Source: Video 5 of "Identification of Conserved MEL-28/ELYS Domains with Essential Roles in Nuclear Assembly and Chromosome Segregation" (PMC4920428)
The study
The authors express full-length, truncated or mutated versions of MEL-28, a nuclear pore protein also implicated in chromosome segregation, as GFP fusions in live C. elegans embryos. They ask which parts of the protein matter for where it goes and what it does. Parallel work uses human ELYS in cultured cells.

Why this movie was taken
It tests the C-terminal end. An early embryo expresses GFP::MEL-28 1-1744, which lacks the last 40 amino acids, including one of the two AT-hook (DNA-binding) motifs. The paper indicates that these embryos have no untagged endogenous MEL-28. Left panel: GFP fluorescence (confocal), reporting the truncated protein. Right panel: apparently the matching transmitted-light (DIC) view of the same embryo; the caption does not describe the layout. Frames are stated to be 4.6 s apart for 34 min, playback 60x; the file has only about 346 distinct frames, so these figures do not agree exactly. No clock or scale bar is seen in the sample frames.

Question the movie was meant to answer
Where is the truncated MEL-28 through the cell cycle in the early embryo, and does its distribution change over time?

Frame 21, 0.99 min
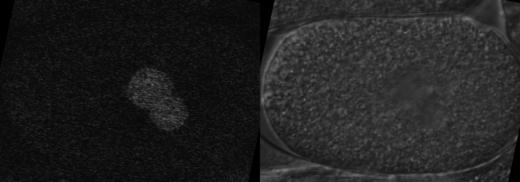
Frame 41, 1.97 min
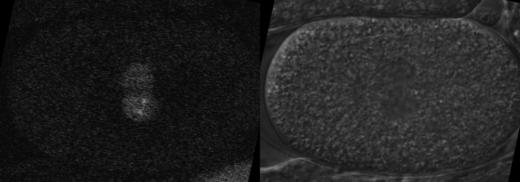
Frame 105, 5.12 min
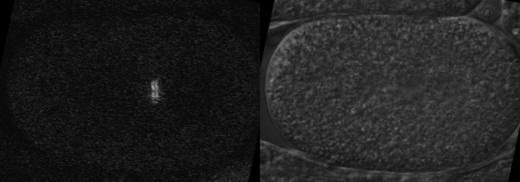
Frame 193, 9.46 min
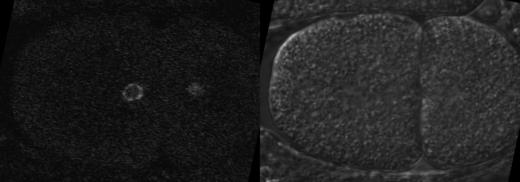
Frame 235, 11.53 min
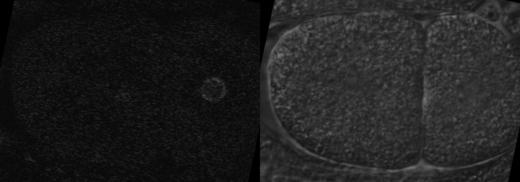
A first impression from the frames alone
Truncated MEL-28 dims on anaphase chromosomes in three successive divisions. Seen: bright double lines at metaphase (5.12 min) become weaker at 5.81 min and barely visible by 6.80 min. AB's sets (19.71 to 20.89 min) and P1's sets (25.23 to 26.02 min) also dim. The notes measure a fall to about a fifth of the summed metaphase signal in the zygote, while the full-length control stays roughly level. Inference: the last 40 residues, including an AT-hook, may be needed to hold MEL-28 on chromatin once kinetochore binding is released, so the defect would show only in anaphase. Focus drift is an alternative, especially in P1, but would have to recur at the same stage three times.

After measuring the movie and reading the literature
Shortened pore protein fades from separating chromosomes
In one worm embryo, a nuclear pore protein missing its last 40 amino acids looked normal on chromosomes lined up for division but lost about two-thirds of its signal soon after they separated, whereas the full-length protein stayed on in two other embryos.

What could not be tested comes first. No histone marker, z-stack or AT-hook point mutant exists for this construct, and there is one 1-1744 embryo. The only z-projected comparison, a loop2 mutant with an intact C-terminus (S4), halves its signal in anaphase before recovering. That counts against a simple story.

MEL-28 sits on kinetochores at metaphase, moves onto chromatin in anaphase, then seeds nuclear pores. The movie shows MEL-28 lacking its last 40 residues in an embryo with no normal copy. The fading is there. In the zygote the two sets stay visible and narrow while they dim. Summed signal falls to 0.32 of its early-anaphase value in the zygote, 0.37 in AB and 0.27 in P1, 3 of 3 divisions. P1 is weak, because the focal plane shifts there; AB has no control, because full-length AB sets leave the plane. Peak brightness, not total signal, gives the 'fifth' the first reader quoted. Signal returns as the envelopes reform, so it is not bleached.

Full-length protein stays at 0.81-1.15 in 4 of 4 measurable divisions of two embryos. A rescuing internal deletion stays near 0.8, once a focus dip (raw value 0.28) is set aside by the envelope. The longer truncation, 1-1629, in its one homozygous zygote falls to 0.28 on a similar time course. A heterozygous 1-1629 embryo also dims, but from before anaphase and with recovery to 0.9, so I do not count it.

The best reading is a handover: the N-terminal half holds MEL-28 at kinetochores, and the tail helps hold it on chromatin afterwards. The signal loss is seen; the handover, and the role of the AT-hook rather than its neighbours or the embryo's poor health, are inferred.

The paper states that 1-1744 localizes normally in mitosis, citing this movie, but Fig 5 shows only interphase and metaphase, and Fig 6A has no zygote anaphase frame. It does report, in the S6 caption, that Delta1239-1728 is absent from anaphase chromosomes, and argues that AT-hooks help chromatin binding. The frog ELYS tail binds nucleosomes through its AT-hook and last residues. The kind of effect is therefore known. What is left as new is the loss at anaphase, after normal metaphase signal, from removing just 40 residues, in one embryo. It qualifies one sentence of the paper and deserves a z-stack with a histone marker.

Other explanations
1. Normal release made more visible by the construct or embryo (about 15%): S4 shows a protein with intact C-terminus halving in mid-anaphase even in z-projection. Against: 4 of 4 full-length divisions do not, and S4 carries a loop2 mutation plus untagged MEL-28.
2. Indirect effect of a sick embryo, e.g. altered chromatin (about 10%). 1-1744 rescues only about 35%. Not excluded; the heterozygous 1-1629 embryo also dims but is focus-confounded.
3. Focus or spindle tilt (about 10%): a real contributor in P1, possible in AB, and full-length AB sets also leave the plane. Against in the zygote: both sets dim together, width unchanged, envelope unchanged, and S10 bottom repeats it.
4. Display scaling or low expression (about 5%): contrast of each movie unknown. Against: similar cytoplasm in main and S9, no clipping, dim Delta1140-1186 retained.
5. Bleaching (<1%): signal rises again at telophase.

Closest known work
Nearest, opened: PMC4920428 (source). Same: Delta1239-1728 absent from anaphase chromosomes, and 1-1629 with reduced interphase chromatin affinity. Different: the paper describes 1-1744 as normal in mitosis. Left as new: a 40-residue C-terminal loss, normal at metaphase, dimming in anaphase in one live embryo, with the same in one 1-1629 zygote.
PMC6499780, opened (passages): frog ELYS C-terminal peptide; AT-hook mutation drastically reduces nucleosome binding in vitro, and loss of the last ten residues abolishes it. Predicts this result; no live anaphase test in the passages read.
PMC11094025, opened (passages): ELYS moves from kinetochores to decondensing chromosomes, binding attributed to the AT-hook; no truncation test in the passages read.
PMC7764596, PMC5730577: abstract openings only. Rasala 2008 seen only as a citation.

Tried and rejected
The threshold-mask sum undercounts dim sets and includes spindle glow; replaced by fixed apertures. S4 was tried as a focus-robust control and came out partly against the reading; it is not matched (loop2 mutant, heterozygous, 15 s steps) and its peak finder wanders after nuclei grow. AB in S9 and S3 top leaves focus, so AB has no control. The S10 heterozygote is not used as support. The 1-1744 P1 is kept in the count but marked as confounded by a plane shift.

